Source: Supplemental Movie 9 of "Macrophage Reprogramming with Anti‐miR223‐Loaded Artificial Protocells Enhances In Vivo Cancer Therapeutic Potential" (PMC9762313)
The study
The authors make protocells, artificial micro-compartments about 2 µm across bounded by a cross-linked protein-polymer membrane, inject them into living zebrafish, and test whether they could serve as vehicles for delivering cargo (an inhibitor of the microRNA miR223) to neutrophils and macrophages.

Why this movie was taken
It belongs to the tests of local, rather than intravenous, injection. Protocells without anti-miR223 cargo were injected at high concentration (1.25 × 10^7 per µL, 1 nL) into one somite on the flank of an anaesthetised 3-day-old Tg(mpeg1:mCherry) larva. Red: macrophages (mCherry). Green: FITC-labelled protocells. Yellow: red and green overlapping in the projected image, which alone does not prove that one is inside the other. The grey background shows the flank tissue (probably transmitted light). Single panel; confocal time-lapse, shown as maximum projections. Filming is described as at 1.5 h after injection; the printed clock runs from 0 to 330 min over 166 frames, so about 2 min per frame. No scale bar is visible in the frames supplied.

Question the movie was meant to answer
How do macrophages and locally injected protocells behave in and around the injection site over several hours?

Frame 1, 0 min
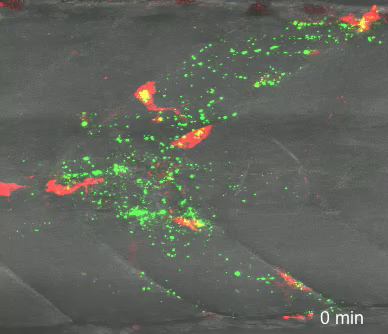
The flank of this 3-day-old larva is built of chevron-shaped muscle blocks, the somites, separated by connective-tissue sheets called myosepta. Macrophages patrol it, crawling through narrow spaces between fibres and engulfing microbes and debris. At this age, defence is essentially innate; neutrophils should also be present but carry no label here. The injection adds thousands of protocells, roughly bacterium-sized and so easily phagocytosed, plus a needle wound that can attract macrophages by itself. The experiment asks whether macrophages gather, take up protocells, and stay or carry them away.

About 1.5 h after injection, the protocells trace much of the injected somite's chevron. Many lie singly or in short rows, probably wedged between muscle fibres, with denser clumps near the middle and some along the ventral myosepta. Roughly eight macrophages are already in or beside this deposit. Several are stretched out, and one bears a long, thin process, shapes that suggest crawling or probing. Uptake has probably begun: that cell holds a compact cluster of FITC signal within its body outline, and its spindle-shaped neighbour holds smaller spots. Macrophages at the dorsal tip and beside the ventral clump overlap FITC as well, although the projection cannot exclude protocells lying above or below. Most protocells remain outside any labelled macrophage, leaving a large uncleared supply.

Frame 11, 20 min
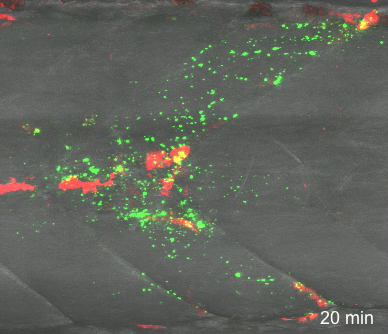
The macrophages are now moving through the deposit, and the clearest one carries its load with it. The cell with the compact FITC cluster sent its body along its thin process and reached its spindle-shaped neighbour within about 10 minutes, so that process was its leading edge. Its cluster stretched as the cell elongated, then rounded up again while staying within the body outline, which strengthens the case for internalised protocells, though firm surface attachment remains possible. The two cells overlapped, then partly separated by 20 minutes, so contact is likelier than fusion.

Beside the central clumps, a horizontal macrophage advanced a little. From 18 minutes a neighbouring row of protocells lost its order, and by 20 minutes some of its FITC overlapped the cell, which shows handling or contact but does not establish uptake. Another macrophage slid down the ventral myoseptum, which may guide it.

FITC also moves where mCherry is weak. A small cluster ran from the large dorsal clump down the myoseptum and back within about 10 minutes, and two dotted clusters left the deposit's dorsal fringe near the apex. Unlabelled phagocytes, perhaps neutrophils, probably carry them. Isolated protocells in the dorsal somite stayed put, so cells, more than free drift, redistribute the particles.

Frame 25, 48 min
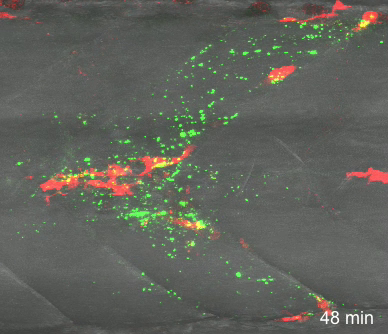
Macrophages are now being drawn in from outside the deposit, and those that arrive settle on protocells. One that waited beyond the central clumps, nearly free of FITC, stretched toward them by 30 minutes and joined the horizontal macrophage. The protocell row beside that cell had regained its order by 24 to 26 minutes, so it had not been engulfed. By 44 to 48 minutes it again overlapped mCherry, which may be contact or uptake. Dorsally, a macrophage parted from the loaded cell at the somite's dorsal tip at about 38 minutes and within six minutes sat on the largest dorsal clump. Part of that clump then ran away down the myoseptum between 42 and 48 minutes with little mCherry, so the macrophage did not simply engulf it. Wound signals or earlier arrivals could guide this recruitment.

The central loaded cell probed dorsally at 24 minutes, then pulled back with its FITC, again favouring internalisation. The pair separated further by 34 minutes, supporting contact over fusion.

mCherry-poor FITC clusters also moved elsewhere. One that had left near the apex came back by 34 to 36 minutes, another travelled along the midline into the deposit between 38 and 44 minutes, and a bright clump formed dorsal to the loaded cell at 40 minutes and crept along it. Unlabelled cells, perhaps neutrophils, probably hold them. Most scattered dorsal protocells remain.

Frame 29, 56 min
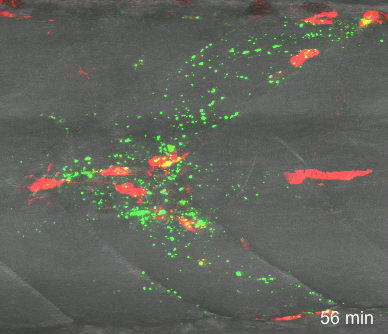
Macrophages are now sampling the deposit one clump at a time, and contact does not always end in uptake. The dorsal macrophage extended along the myoseptum to the end of a protocell row by 50 minutes. FITC there now overlaps its front and no free clump remains beside it, so engulfment is likely. Behind it, other protocells stayed with faint mCherry, perhaps a retraction remnant, so its first clump was visited and left.

The central group has separated into compact cells, the outermost bristling with fine processes. Much of the FITC row they covered now lies free, so that overlap was largely not uptake. The loaded cell retracted but kept its cluster. The mCherry-poor clump beside it moved dorsally until 54 minutes, then back against it by 56, as one unit, so an unlabelled cell probably holds this clump.

Recruitment continues: an almost FITC-free macrophage advanced along the midline toward the deposit, fastest between 50 and 54 minutes.

Another FITC cluster, with little mCherry, travelled dorsally from the deposit's dorsal fringe near the apex, probably inside an unlabelled cell such as a neutrophil. Carriage therefore runs outward as well as inward.

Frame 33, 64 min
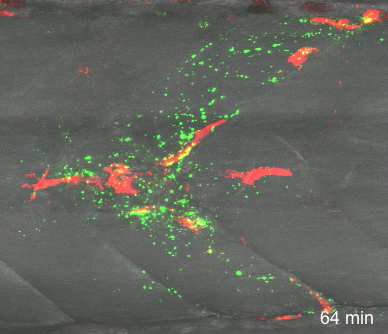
The macrophages are using the myosepta and midline as routes, and the loaded central cell is now on the move. It sent a thin process dorsally along the myoseptum by 58 minutes, reached the near end of a protocell row by 60, and then pulled its body forward behind this leading edge. Its FITC cluster stretched out within the advancing body, more evidence of internalised cargo. One FITC spot under the process, however, matches a protocell already lying there and stayed put: contact, not yet uptake.

The FITC-poor midline macrophage advanced steadily, front and rear together, and its faint leading edge now reaches the deposit's sparse fringe. Between 62 and 64 minutes a macrophage rapidly spread up the ventral myoseptum, probably the one that had slid down it earlier and left that stretch empty. Wound or phagocyte signals may steer both.

The dorsal macrophage briefly extended back toward its abandoned clump, then withdrew without clearing it.

The mCherry-poor FITC cluster that left the dorsal fringe kept travelling toward the dorsal edge, covering about one somite length in 14 minutes by 62 minutes. Such a directed path fits transport by an unlabelled cell.

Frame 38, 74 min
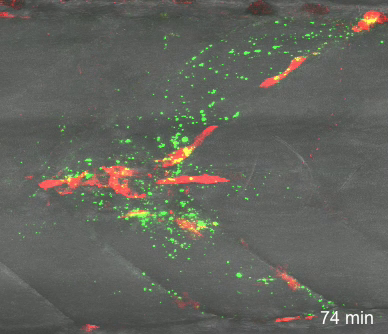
The midline macrophage has now entered the deposit by committing to one of two leading branches. It forked at 66 minutes, lengthened one arm into a thin process among the protocells by 70 while the other withdrew, and by 74 had drawn its rear forward, as expected when rear contraction follows adhesion at the front. FITC spots now overlap this initially FITC-poor cell, probably early uptake or contact.

The loaded central cell did not migrate as I implied: it pulled back by 68 minutes and re-extended only partway, keeping its cluster and leaving the contacted protocells behind.

Ventrally, the macrophage on the myoseptum climbed with its rear following, exposing an uncleared protocell row, while a fainter macrophage arrived at the next myoseptum.

The dorsal macrophage's abandoned clump shifted briefly along the myoseptum at 68 minutes, so a cell with little mCherry may hold it. Another mCherry-poor cluster travelled dorsally by 68 minutes and settled beside the loaded ventral macrophage, again suggesting an unlabelled carrier.

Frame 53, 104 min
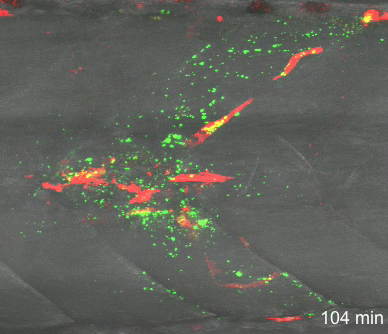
The macrophages are now pausing, feeding and setting off again, and the loaded central cell has finally migrated. Its front reached the protocell row by 84 minutes and passed it by 94. Its FITC cluster moved dorsally with it, steadily from about 80 to 100 minutes, strong support for internalised cargo. At 96 to 98 minutes its tip met the dorsal macrophage in a thin bridge, which had broken by 104. The clump beside it, with little mCherry, kept changing shape and shifting, so it is probably held by an unlabelled cell and is not simply left-over supply.

The dorsal macrophage moved along the somite, keeping its FITC spots. The row end it had covered is bare by 98 minutes while the rest of that row remains, the clearest sign yet of uptake. The branched cell at the apex pushed a thin process toward the midline macrophage by 84 minutes, then drew its body after it. Its brief FITC-free ring at 94 minutes may be a ruffle or macropinosome.

The midline macrophage shortened by 80 minutes but re-extended away from the deposit, so its entry was not the firm commitment I implied.

Ventrally, one macrophage left the myoseptum, stretched across the somite over a protocell row and then bent dorsally, probably threading between fibres. Its fainter neighbour went back down the next myoseptum, disappearing from view by 100 minutes and leaving protocells uncleared.

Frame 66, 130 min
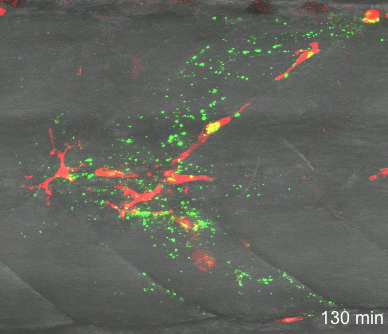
The macrophages are switching between extended and compact states while staying mostly at the deposit. The loaded central cell and the dorsal macrophage extended toward each other along the myoseptum, touched or overlapped again at 112 to 116 minutes, then separated by 122. The loaded cell next sent a process back toward the midline macrophage, while its body held its new dorsal site. Its FITC cluster stayed with the cell body and rounded up, consistent with phagosomes gathering there.

Ventrally, the stretched macrophage let go of the protocell row by 112 minutes and contracted into a rounded, mottled cell with little FITC. Much of the row remained, so that contact was largely not uptake. The mottling could be unlabelled vacuoles.

At the apex, a macrophage drew out of the crowded group and grew branched processes, probably sampling tissue beyond the densest protocells.

The mCherry-poor clump beside the loaded cell tightened by 116 minutes and loosened by 130. A small cluster with little mCherry reached a bright ventral protocell spot by 112 to 114 minutes, and the joined clump then spread into a branched shape. Unlabelled cells, perhaps neutrophils, may hold both.

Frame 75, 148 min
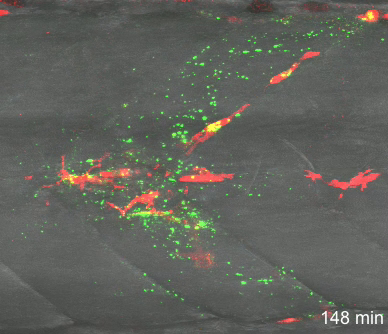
The deposit keeps recruiting macrophages while those already there touch, feed and let go. A branched, almost FITC-free macrophage came in along the midline: it sent its front toward the deposit between 132 and 144 minutes, then drew its body after it by 148. The resident midline macrophage released its rear hold and shifted outward toward this newcomer, so recruitment and departure share one route.

The loaded central cell withdrew its midline process by 140 minutes as the dorsal macrophage reached back along the myoseptum. They met again, their bridge thinned, and they had separated by 148. Each kept its FITC, so this repeated contact shows no clear transfer of cargo.

At the apex, the branched macrophage withdrew most of its arms and lengthened into the deposit, where it gained FITC overlap, probably from gathering or uptake, though it also overlaps its neighbour.

Ventrally, the loaded macrophage that had stayed beside the ventral clump since filming began set off: from 146 minutes it flattened and stretched toward the neighbouring protocell row, where mCherry now appears. Farther ventrally, the branched FITC clump opened into a ring by 132 to 136 minutes, then compacted, consistent with handling by an unlabelled cell.

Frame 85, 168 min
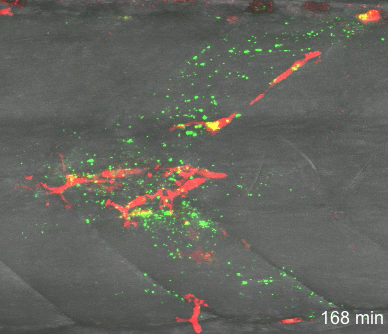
Recruitment now adds to the resident macrophages instead of replacing them. The midline newcomer crawled quickly into the deposit, meeting the resident midline macrophage by about 158 minutes. The resident had already turned its branches back among the protocells, so its outward shift was another excursion, not the departure I suggested. By 168 minutes the pair had spread through the central deposit, one arm reaching the ventral apical macrophage; overlap prevents assigning every branch to a cell. Another almost FITC-free macrophage entered from the ventral edge and branched up toward the protocells.

The loaded ventral macrophage left its post beside the ventral clump: its mCherry was gone from there by 152 minutes, just as mCherry spread along the neighbouring row. It probably slid onto the row. Loss of mCherry can also mark macrophage death, as in infected zebrafish larvae (PMC5717010), but death would not explain the gain along the row. About 70% of the FITC at its old site stayed.

The dorsal macrophage came right down to the loaded central cell by 158 minutes, then recoiled, their bridge thinning until they parted by 168. Each again kept its FITC, so contact still shows no clear cargo transfer. The loaded cell sent a thin process through the neighbouring mCherry-poor clump, which had shifted toward it. It may be pulling protocells in, although an unlabelled cell could be moving them; most remain distinct from its internal cluster.

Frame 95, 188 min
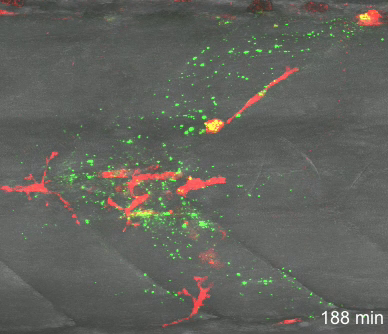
The macrophages are now letting go of contacts, and one leaves the deposit without obvious cargo. The apical macrophage crept outward along the midline, fastest between about 174 and 182 minutes, and spread three long processes, one along the neighbouring myoseptum. Its FITC overlap disappeared while protocells remained at the place it left, so the gain I read as gathering or uptake was mostly contact.

The loaded central cell withdrew its process and rounded up by 178 minutes, leaving most of the nearby clump behind, so it was not hauling these protocells in as I suggested. Its FITC is now resolved into packed spots nearly filling the cell, as expected of many phagosomes; the amount is close to what it held at 60 minutes, so the cell has compacted around its load more than added to it. The dorsal macrophage shortened against it, then re-extended by 188 minutes, again without clear cargo transfer.

The midline pair drew apart, and the arm to the ventral apical macrophage was lost after 184 minutes. That branched cell stayed arched over its protocell row, while the mCherry lying along the row itself is probably the macrophage that slid there. The ventral newcomer advanced dorsally, still nearly FITC-free and trailing a thin process, probably a lingering rear adhesion.

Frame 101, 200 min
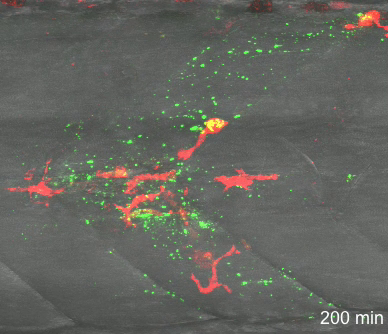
Macrophages are changing places around the deposit while FITC clusters move through it without them. The dorsal macrophage released its outer hold after 192 minutes, contracted onto the loaded central cell, and by 200 a FITC-poor process with a swollen tip emerged toward the midline. It probably squeezed past; overlap prevents assigning the loaded cluster or excluding cargo exchange.

A midline macrophage moved outward from about 192 minutes. An FITC spot over it slid along its length, emerged ahead by 198 and raced away along the midline by 200, so that overlap was probably an unlabelled carrier, perhaps a neutrophil, passing by. Another mCherry-poor cluster travelled from the dorsal edge toward the somite's apex. Such speed and directed paths argue against drift.

Ventrally, the newcomer freed its trailing process by about 194 minutes, met the mottled macrophage, then reached toward the myoseptum, still FITC-free. The apical macrophage retracted processes and shifted slightly inward, so its exit was not the committed departure I suggested.

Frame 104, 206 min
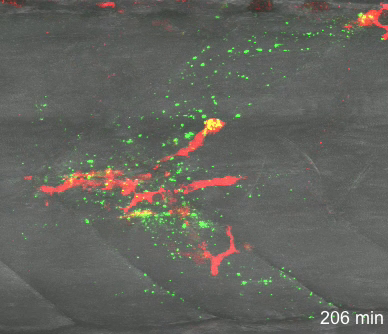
The macrophages are repolarising back toward the protocells. The midline macrophage sent thin processes into the deposit at 202 minutes, withdrew its outer arm by 204, and drew its body inward by 206, so its outward movement was another excursion. The apical macrophage also retracted its outer processes and extended inward, meeting a cell that had stretched toward it. These reversals fit guidance by a cue persisting at the deposit.

The FITC-poor process beside the loaded cell lengthened toward the midline and then thickened, but has not separated; the loaded cell may have made it, instead of another cell squeezing past. The packed FITC stayed in the rounded body.

The ventral apical macrophage lifted most of its body off its protocell row. Both FITC and mCherry stayed along the row, so this FITC is not the branched cell's cargo. A second, flatter macrophage, probably the loaded one that slid there, lies along the row and may hold some of it. Ventrally, the FITC-free newcomer retracted its rear branches and crept dorsally.

The mCherry-poor cluster near the apex left the deposit along a curving path, again suggesting an unlabelled carrier.

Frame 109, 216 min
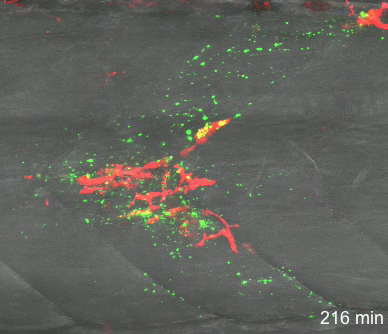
The macrophages are converging on the protocells, and the two dorsal cells have finally separated. The FITC-poor process beside the loaded cell narrowed at its neck, detached by 210 to 212 minutes, and crawled to the midline group by 216. It was therefore probably the dorsal macrophage squeezing past, not an extension of the loaded cell as I later suggested. A small FITC cluster travelled at its rear, as expected of cargo carried in the trailing body; overlap still leaves its origin uncertain. The loaded cell kept most of the FITC, then stretched out with its cluster spreading along it, fitting several movable phagosomes.

The midline and apical macrophages both pulled their outer ends inward, the former branching among protocells. Ventrally, the FITC-free newcomer climbed dorsally and by 216 sent a thin, curved process toward the ventral clump, while the faint, mottled macrophage also shifted toward it. This shared direction fits a persistent local cue, but little new uptake is evident.

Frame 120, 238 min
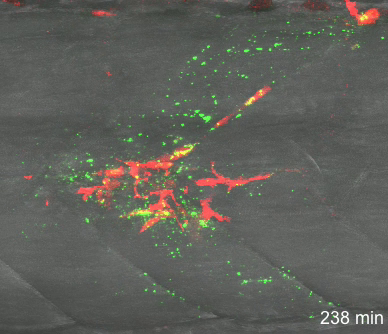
The macrophages are dispersing along the myoseptum and midline, and the loaded cell's outline has parted into two bodies. By 224 minutes one body, with a string of FITC spots, advanced dorsally, while the other carried the packed cluster inward and reached the midline group by 238. Two overlapping cells drawing apart would explain this, and division is unlikely since no mitotic rounding is evident; the dorsal macrophage may therefore have stayed there, and the cell that squeezed past earlier may have been a third. One macrophage stretched over a bridge too thin to see is the alternative. FITC travelling with both bodies supports internalised cargo in each.

The FITC-free ventral newcomer covered the ventral clump by 228 to 230 minutes, then slid off, leaving it largely intact: contact without clear uptake. At the ventral row, an mCherry body emerged from beneath the protocells by 222 minutes and lengthened ventrally by 238, further evidence that a second macrophage lies there below the branched one. The midline macrophage released its inner attachments after 230 minutes and lengthened outward along the midline.

The mCherry-poor clump beside the loaded cell moved dorsally to the protocell row, and another such cluster moved inward along the midline between 224 and 228 minutes; unlabelled phagocytes, perhaps neutrophils, could be moving both.

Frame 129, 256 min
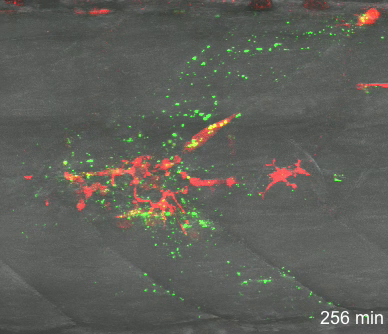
The macrophages are trading places, and one leaves with little visible cargo. The macrophage already stretched outward along the midline slid away, fastest between 244 and 248 minutes, lost contact with its neighbours and spread into a branched star near the next myoseptum, probably sampling again. The FITC-free ventral newcomer climbed into the vacated space: its front reached the midline by 248 minutes, its rear followed by 252, and the ventral clump stayed behind uncleared.

An mCherry-poor FITC cluster travelled out the same way, overlapped the departing macrophage at 252 minutes and lay beyond it by 256. This steady passage again suggests an unlabelled carrier, perhaps a neutrophil, not uptake.

The dorsal and loaded bodies came back together by 248 minutes into one smooth spindle with FITC at both ends. Its summed FITC is close to what the loaded cell held before the outline parted, which keeps open the reading of one macrophage stretched between two lobes.

Another macrophage has appeared beyond the dorsal somite, but has not reached the main deposit.

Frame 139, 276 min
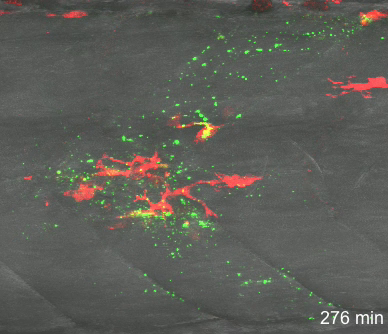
The macrophages are turning back toward the deposit. The starlike macrophage near the next myoseptum sent a thin process inward along the midline by 260 minutes, slid its body after it, and met the FITC-free newcomer by 270; its departure was therefore another excursion. The newcomer had already compacted inward, and their outlines now form a bridge.

The dorsal spindle's two FITC lobes merged into one central cluster by 266 minutes within an unbroken outline. This favours a single macrophage whose phagosomes were gathered, probably by microtubule motors, though overlapping cells remain possible. It then grew a side process along the protocell row and, by 276, had contracted its long axis. The FITC spot at its old dorsal tip stayed put, so that was contact; FITC along the new process could be cargo or underlying protocells.

Beyond the dorsal somite, the newly arrived macrophage advanced with several thin, forked processes. An mCherry-poor FITC cluster travelled dorsally after 266 minutes, again fitting an unlabelled carrier. Most scattered protocells remain uncleared.

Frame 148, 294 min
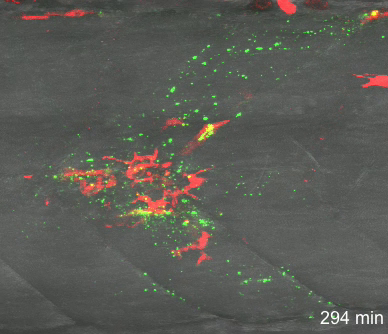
The macrophages are redistributing among protocells, with one arriving as another leaves. The bridge at the midline broke by 280 minutes. The starlike macrophage then drew its rear inward, fastest between 284 and 292, and compacted inside the deposit. Its partner, probably the FITC-free newcomer, went ventrally, crossed the ventral clump by 288 to 292 and left much of it behind. By 294 it had forked, one arm touching another small protocell cluster: renewed sampling, not clear uptake.

The dorsal spindle drew in its side process by 282 minutes and re-elongated with a faint tail toward the midline. Its packed FITC spots stayed with the body, again favouring internalised cargo. A faint, curved mCherry body dotted with FITC stayed on the protocell row beside it and kept changing shape. It is probably another macrophage lying deeper, or a piece of the process left behind, so the FITC there is not the spindle's cargo.

The outer apical macrophage reached inward by 284 minutes, then contracted into a looped shape overlapping several FITC spots, possibly early uptake or enclosed spaces between its branches. Beyond the dorsal somite, the forked macrophage drew back, so its approach was an excursion. The mCherry-poor cluster reached the dorsal edge, again suggesting an unlabelled carrier.

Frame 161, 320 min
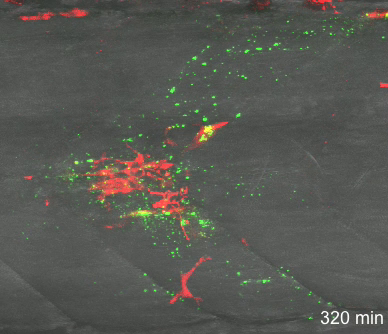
The macrophages are gathering again in the central deposit, where they move among the protocells more than they clear them. The starlike macrophage crept inward from 298 minutes and joined the apical macrophage by 312, which pulled in its outer end by 316. They now form a dense, overlapping group, so neither can be outlined. Protocells stayed where the outer end had been, so at least some of that FITC overlap was contact, not the early uptake I suggested.

The ventral apical macrophage slid off its row, leaving the FITC behind, and sent a thin process past the ventral clump. The ventral newcomer stretched ventrally by 308 minutes, freed its rear from the small protocell cluster by 316 and left it uncleared, again sampling without visible uptake.

The dorsal spindle stayed put with its packed FITC, consistent with stable phagosomal storage. Nearly seven hours after injection, most scattered dorsal protocells remain; those wedged between fibres may be hard to reach.

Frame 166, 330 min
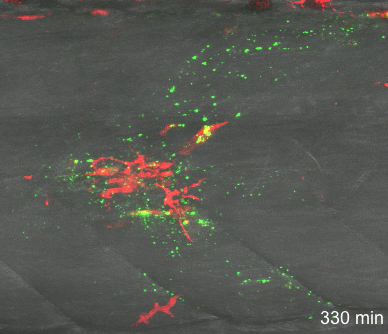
The macrophages remain active to the end, sampling protocells without clearing the deposit. The FITC-free ventral newcomer pulled in its long dorsal arm by 326 minutes, then crawled ventrally, completing this visit without visible cargo. The ventral apical macrophage kept its process past the ventral clump and branched outward, mostly by 324 minutes; its former FITC row stayed put, again arguing that the overlap was contact. The central group spread thin arms but still cannot be separated into cells.

The dorsal spindle lengthened its tail toward the midline, and its FITC stretched into two lobes within the outline, consistent with movable phagosomes in one persistently loaded macrophage.

An mCherry-poor FITC cluster left the ventral clump and followed the myoseptum steadily to the protocells farther along it, probably carried by an unlabelled phagocyte, perhaps a neutrophil.

About seven hours after injection, macrophages remain concentrated at the deposit, with strong evidence of uptake in few. Most scattered dorsal protocells persist, so local injection leaves a lasting depot; delivery of active cargo was not tested here.

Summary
Macrophages defend the larval flank by crawling between muscle fibres and along myosepta, engulfing particles they can reach. When filming began, about 1.5 h after injection, protocells filled much of one somite and roughly eight macrophages were in or beside the deposit; several already overlapped FITC. Over the next hour others came in along the midline and myosepta, the mCherry area in view rose by about 40%, and it then stayed high. Macrophages sampled clumps by extending and retracting processes, and often left them uncleared. A few bodies carried FITC as they changed shape: the central loaded cell migrated dorsally with its cluster (80 to 100 min), packed spots filled it by 188 min, and a spindle-shaped cell in that region still held a large cluster at 330 min, although overlaps around 200 to 250 min prevent unbroken tracking. A loaded ventral macrophage stayed beside its clump until 146 min, then apparently slid onto a neighbouring row. Excursions usually reversed (about 158, 206 and 270 min). About 70% of the dorsal spots tracked from the start were still detectable at 328 min, dimmer and almost in place.

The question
The movie answers partly. Macrophages enter, remain at and keep returning to the injected somite, while many protocells stay there as a depot for nearly seven hours after injection (compare 0, 74, 238 and 330 min). Uptake is best supported where the dorsal macrophage covered a row end (50 min) that was later bare beside intact protocells (98 min), and where FITC moves and deforms with the body (10 to 20, 80 to 100 and 276 to 330 min). Much other overlap was contact: the ventral clump stayed after visits at 230 and 290 min. Overlap on the ventral apical row is mixed, since a second macrophage probably lay along it. Projections cannot prove internalisation or measure the fraction taken up. Without a buffer-injected control, protocell attraction cannot be separated from wound attraction, and neither cargo delivery nor neutrophils were tested.

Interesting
First, FITC clusters with little mCherry moved along directed paths, one covering about a somite length in 14 min (48 to 62 min). Another clump stayed beside the loaded macrophage for about three hours, shifting and reshaping (40 to 224 min). Unlabelled phagocytes, perhaps neutrophils, may redistribute protocells. I am fairly confident that cells carry them, but not of which kind. A far-red neutrophil reporter combined with mpeg1:mCherry would test this.

Second, macrophages load unevenly, and the central loaded cell held a similar amount of FITC from about 60 min onward while neighbours amid protocells stayed FITC-poor. It may have filled early and then stopped, or acid quenching of FITC, shown in Dictyostelium phagosomes (PMC2796722), may hide further uptake; bright pixels near saturation also limit this measure. Pairing FITC with a pH-insensitive dye, in single optical sections with a membrane marker, would separate these.

Third, macrophages repeatedly left and returned, suggesting a persistent local cue. The returns are clear, the cue is a guess, and confinement by tissue could contribute. Tracking cells after buffer, inert-bead or protocell injection, with muscle damage labelled, would compare wound and particle signals.

